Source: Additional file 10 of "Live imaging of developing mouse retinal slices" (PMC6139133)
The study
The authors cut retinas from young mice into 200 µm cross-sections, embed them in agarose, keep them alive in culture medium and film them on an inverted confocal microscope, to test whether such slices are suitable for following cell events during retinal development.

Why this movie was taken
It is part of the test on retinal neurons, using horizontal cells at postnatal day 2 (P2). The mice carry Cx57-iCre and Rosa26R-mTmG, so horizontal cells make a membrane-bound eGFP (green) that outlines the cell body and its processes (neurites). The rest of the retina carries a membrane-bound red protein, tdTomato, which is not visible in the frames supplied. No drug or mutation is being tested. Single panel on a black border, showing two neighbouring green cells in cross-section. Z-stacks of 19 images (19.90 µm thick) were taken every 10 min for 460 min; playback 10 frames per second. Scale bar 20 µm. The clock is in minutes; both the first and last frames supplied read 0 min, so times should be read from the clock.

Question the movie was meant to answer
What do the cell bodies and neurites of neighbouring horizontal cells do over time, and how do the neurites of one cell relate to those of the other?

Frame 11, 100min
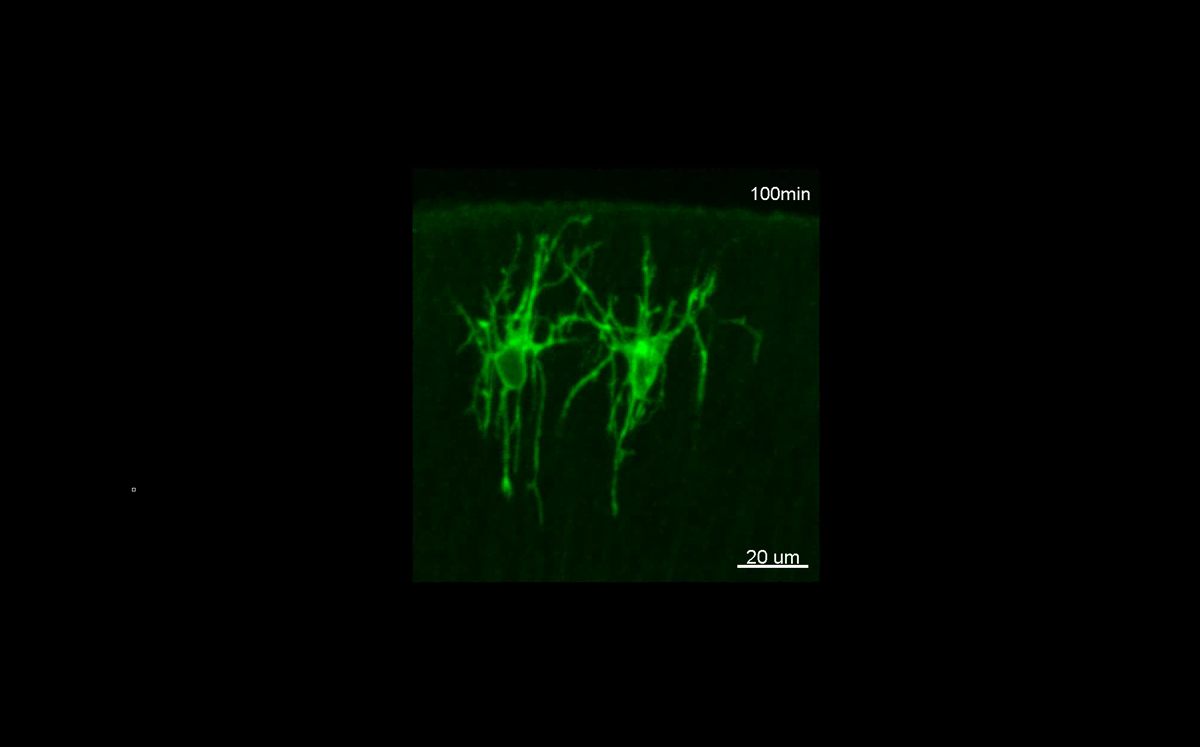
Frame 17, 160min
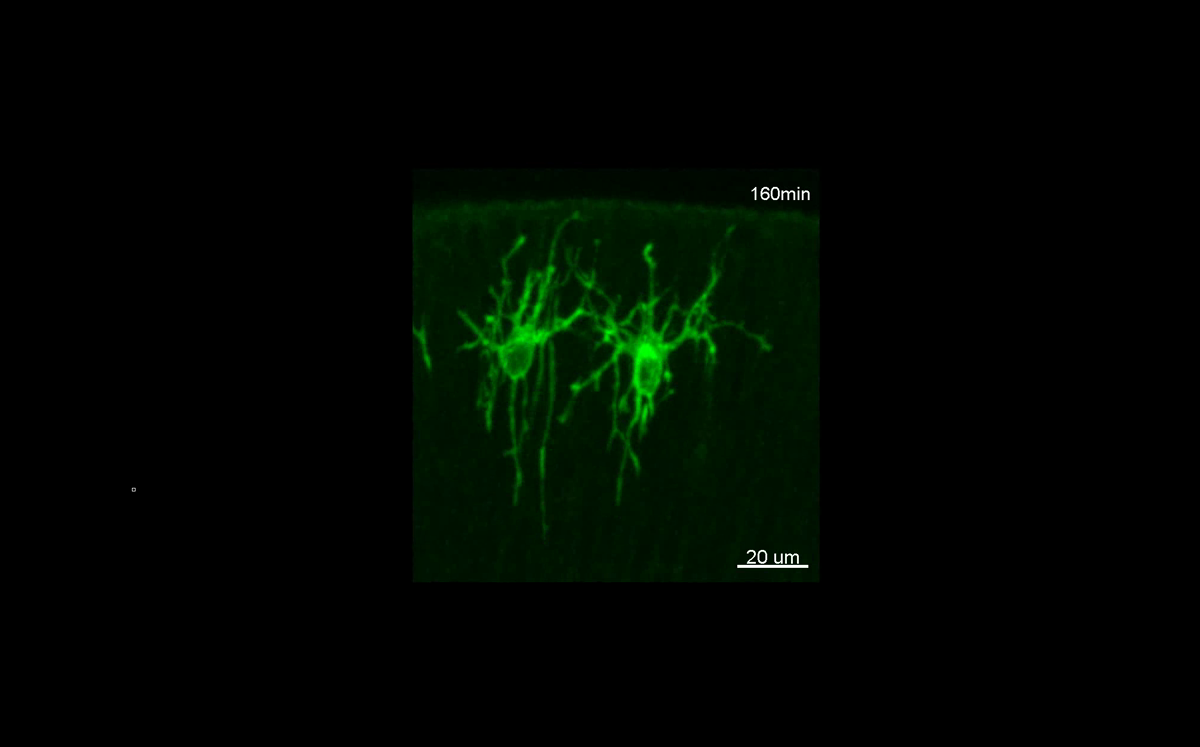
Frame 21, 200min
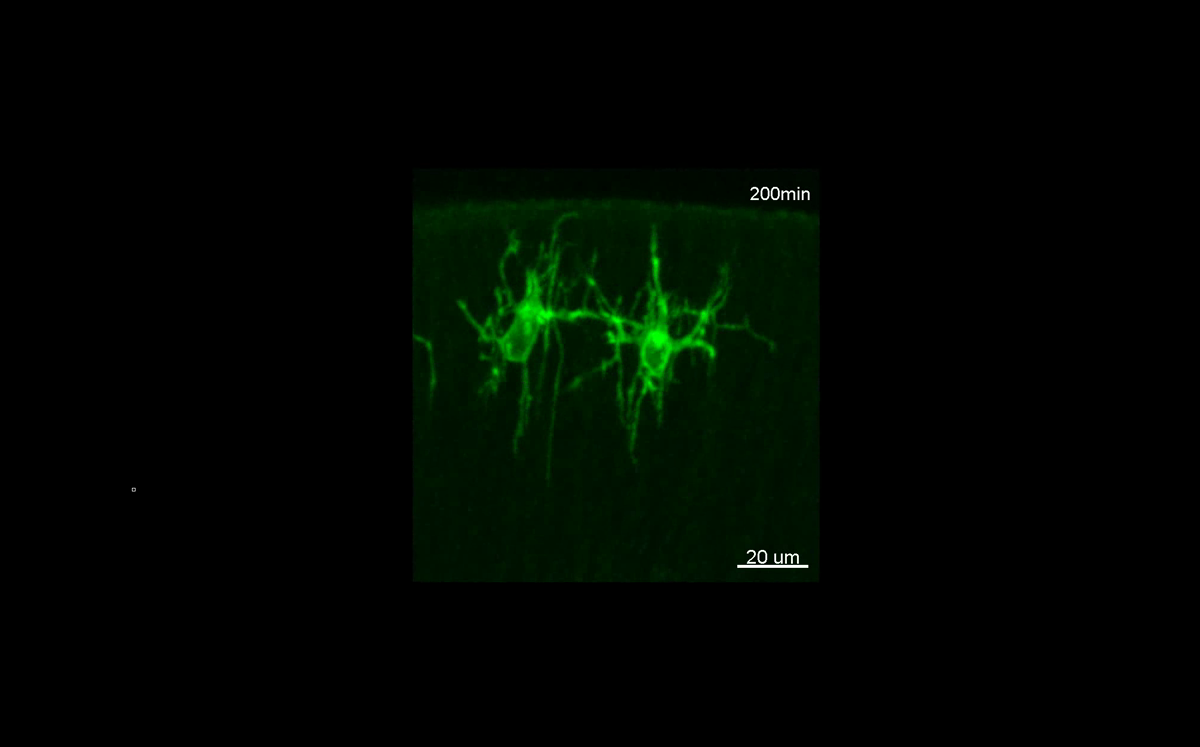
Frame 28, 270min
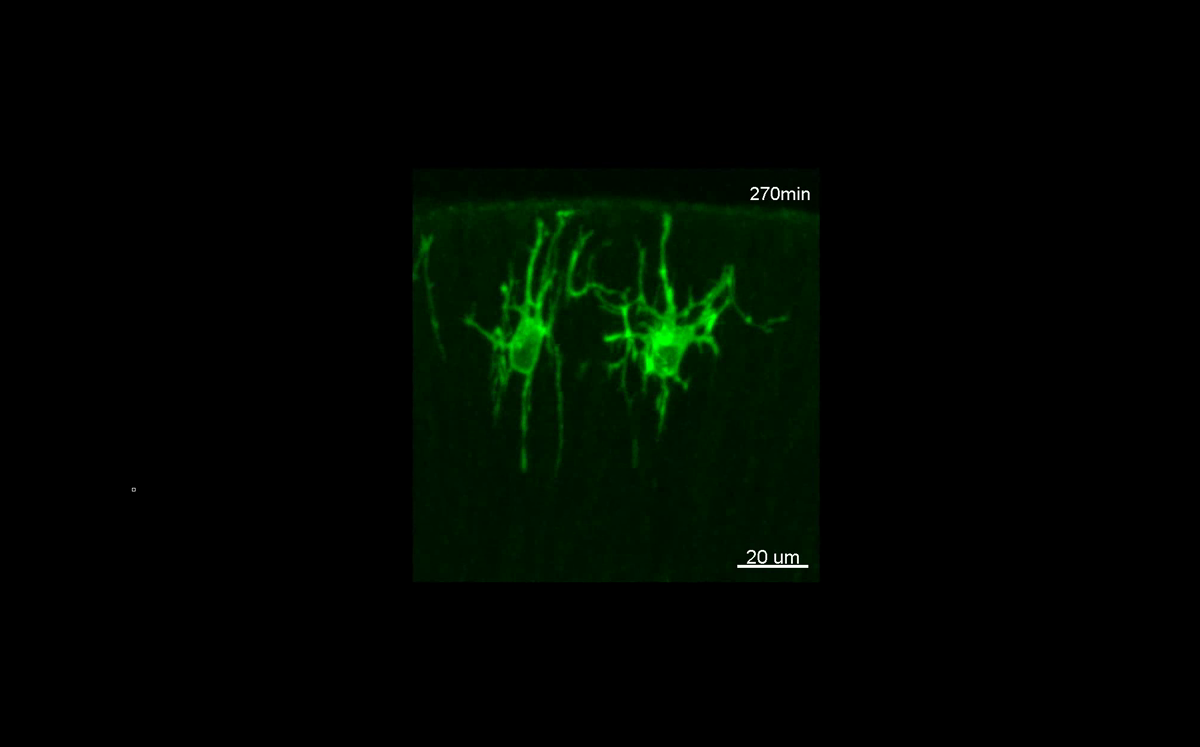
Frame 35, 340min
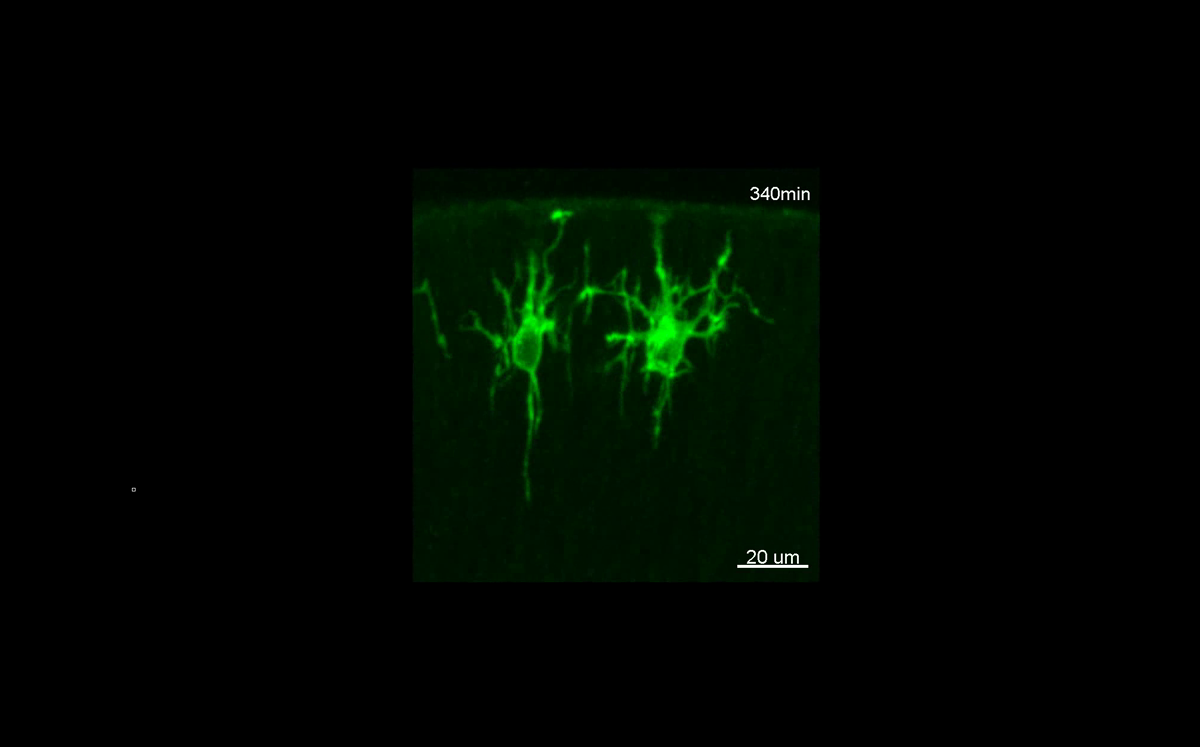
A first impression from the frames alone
The link may bear tension: the left cell body leans into it while it is straight, then rights itself and drops back as it thins and breaks. Seen: the arm is arched at 160 min and nearly level and straight at 200-210 min. Over the same period the left cell body elongates and tilts toward the arm's root. The arm thins from 210 min and is parted by 250 min. Across 210-270 min the body becomes upright and gives back most of its apical shift, while the edge-reaching apical tip stays in place. The earlier notes treat link loss and body drop separately. Inference: a neurite-to-neurite adhesion could carry force and help set cell-body position, so its failure would act like a natural cut. Against this, the drop may start before complete rupture, and basal neurites change at the same time.

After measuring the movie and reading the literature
Cell body rises with or without a link
One young horizontal cell's body rose about 5 µm while its link to a neighbour straightened and sank as the link broke, but the same body rose again later with most of that rise after any visible link had gone, so it is doubtful that the link held it up.

The tests that would decide this, cutting the link, blocking myosin and checking contact in the original z-stack, cannot be run on these files. What follows is one pair and one link-loss event.

Two neighbouring horizontal cells at P2 appear joined by a side arm. The first reader saw the left body lean and rise while the arm was straight, then drop as it broke, and proposed tension.

The movement is real. The main movie repeats images, including frames 19, 24 and 27, so I used Additional file 9, which shows the same cells with tdTomato and no repeats. The arm went from arched (arc/chord 1.17-1.25 at 160-170 min) to straight (1.00-1.01 at 200-230), and its weakest point faded from 71 at 200 min to 9 at 250. The base of the left body rose 4.9 µm and returned 4.5 µm by 260 min. Most tissue windows and the apical edge moved about 0.5 µm or less; two narrow windows moved about 2 µm basally, so shear may add to the drop but does not explain the rise. The lean was also present at 100-140 min.

Timing suits tension. Against it, the movement is vertical while the straight arm is level, and the gap between the cells widens before parting and then barely changes. Of two apical rises in this cell, one coincided with the link. The other, 4.5 µm at 350-400 min, began with a faint possible contact, but 3.4 µm of it came at 380-400 min, when the gap signal was at noise. A third cell also moved apically with no link seen to this pair (1 of 1), partly with its tissue. Basal processes shortened as the left body rose, an association that does not hold over the whole movie (0.64 against 0.16). In Additional file 11, one apparent arm parted without distinct recoil, though it was slack.

I favour spontaneous vertical movement with neurite remodelling, about 70% (inference). Tension is about 10%.

The paper's Fig. 7 uses this pair and plots spacing and overlap, with little body movement reported, but not height, straightening or breakage. The nearest paper opened, PMC9208757, describes multidirectional, shape-changing zebrafish horizontal cells. New here is only a measured rise and return in one mouse cell. My searches found no report of a load-bearing link between horizontal cells, but Huckfeldt 2009 could not be opened.

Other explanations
Load-bearing link, about 12%. For: hub rises until level with the arm and stops; the arm is straight; the body falls as the link fades (1 of 1 event in this pair). Against: a level arm pulls sideways, yet movement is vertical; hub x stays 263-264 px at 200-240 and 260 min (266.5 at 250); cell-centre gap grows 31.6 to 37.1 µm during 180-220 min, before parting, then stays 36.4-36.8 µm over 230-260. Those centres include hub and neurite bases, so this is approximate. Slow relaxation could hide recoil at 10-min sampling, and the second rise had faint contact at its start.
Vertical neurites of the cell itself set body height: about half of the best explanation. Timing only, no causal test.
Repulsion between the cells, about 10%: gap widens while the link thins and ends withdraw. Untested.
Tissue shear, about 8%: excluded as the main cause of the rise, not fully for the drop. Out-of-plane rotation is untested.
Projection overlap without contact is unresolved and would remove the tension idea.

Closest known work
Nearest: PMC9208757 (opened, passages), zebrafish horizontal cells in vivo move up, down and sideways with dynamic protrusions and reversible shape changes. Same: reversible shape and direction change. Differs: species, migratory stage, attribution to crowding. Left as new: a measured 5 µm rise and return in 1 mouse P2 cell in slice, coinciding with straightening and loss of 1 link.
PMC6139133 (opened): same cells, little somal movement, mobile lateral neurites; no vertical excursion described.
PMC4529032 (opened, passages): zebrafish inhibitory neurons have a less directed multipolar phase; horizontal cells move basally then apically.
PMC11440617 (opened, passages): starburst dendrites repel neighbouring bodies and adhere to each other; no tension in the passages read.
PMC11790904 (opened, passages): leading-process extension raises membrane tension and triggers body translocation within one neuron; not a link between neighbours.
PMC2743396 (Huckfeldt 2009): could not be opened, so it may hold a closer match.

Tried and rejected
My first wording said the second rise had no visible link. A later gap measurement found faint possible contact at 360-370 min, so the claim is narrowed to the 380-400 min part.
After parting, the path search found routes of 19-34 above background at 260-300 min, but these detour through apical neurites (arc/chord 1.28-2.19); indirect contact then is not excluded, while the body stayed low.
Body outlines by opening absorbed hub and neurite bases, so landmarks were used; single values such as 290 min (146.3 px) are still outliers. Apical signal did not explain height.
Additional file 11: arm parting at 860-870 min was followed by about 1.7-2 µm basal shift of both bodies together, which may be drift (no red channel to check); the arm was wavy and its contact indirect.
Checks failed with coding errors.

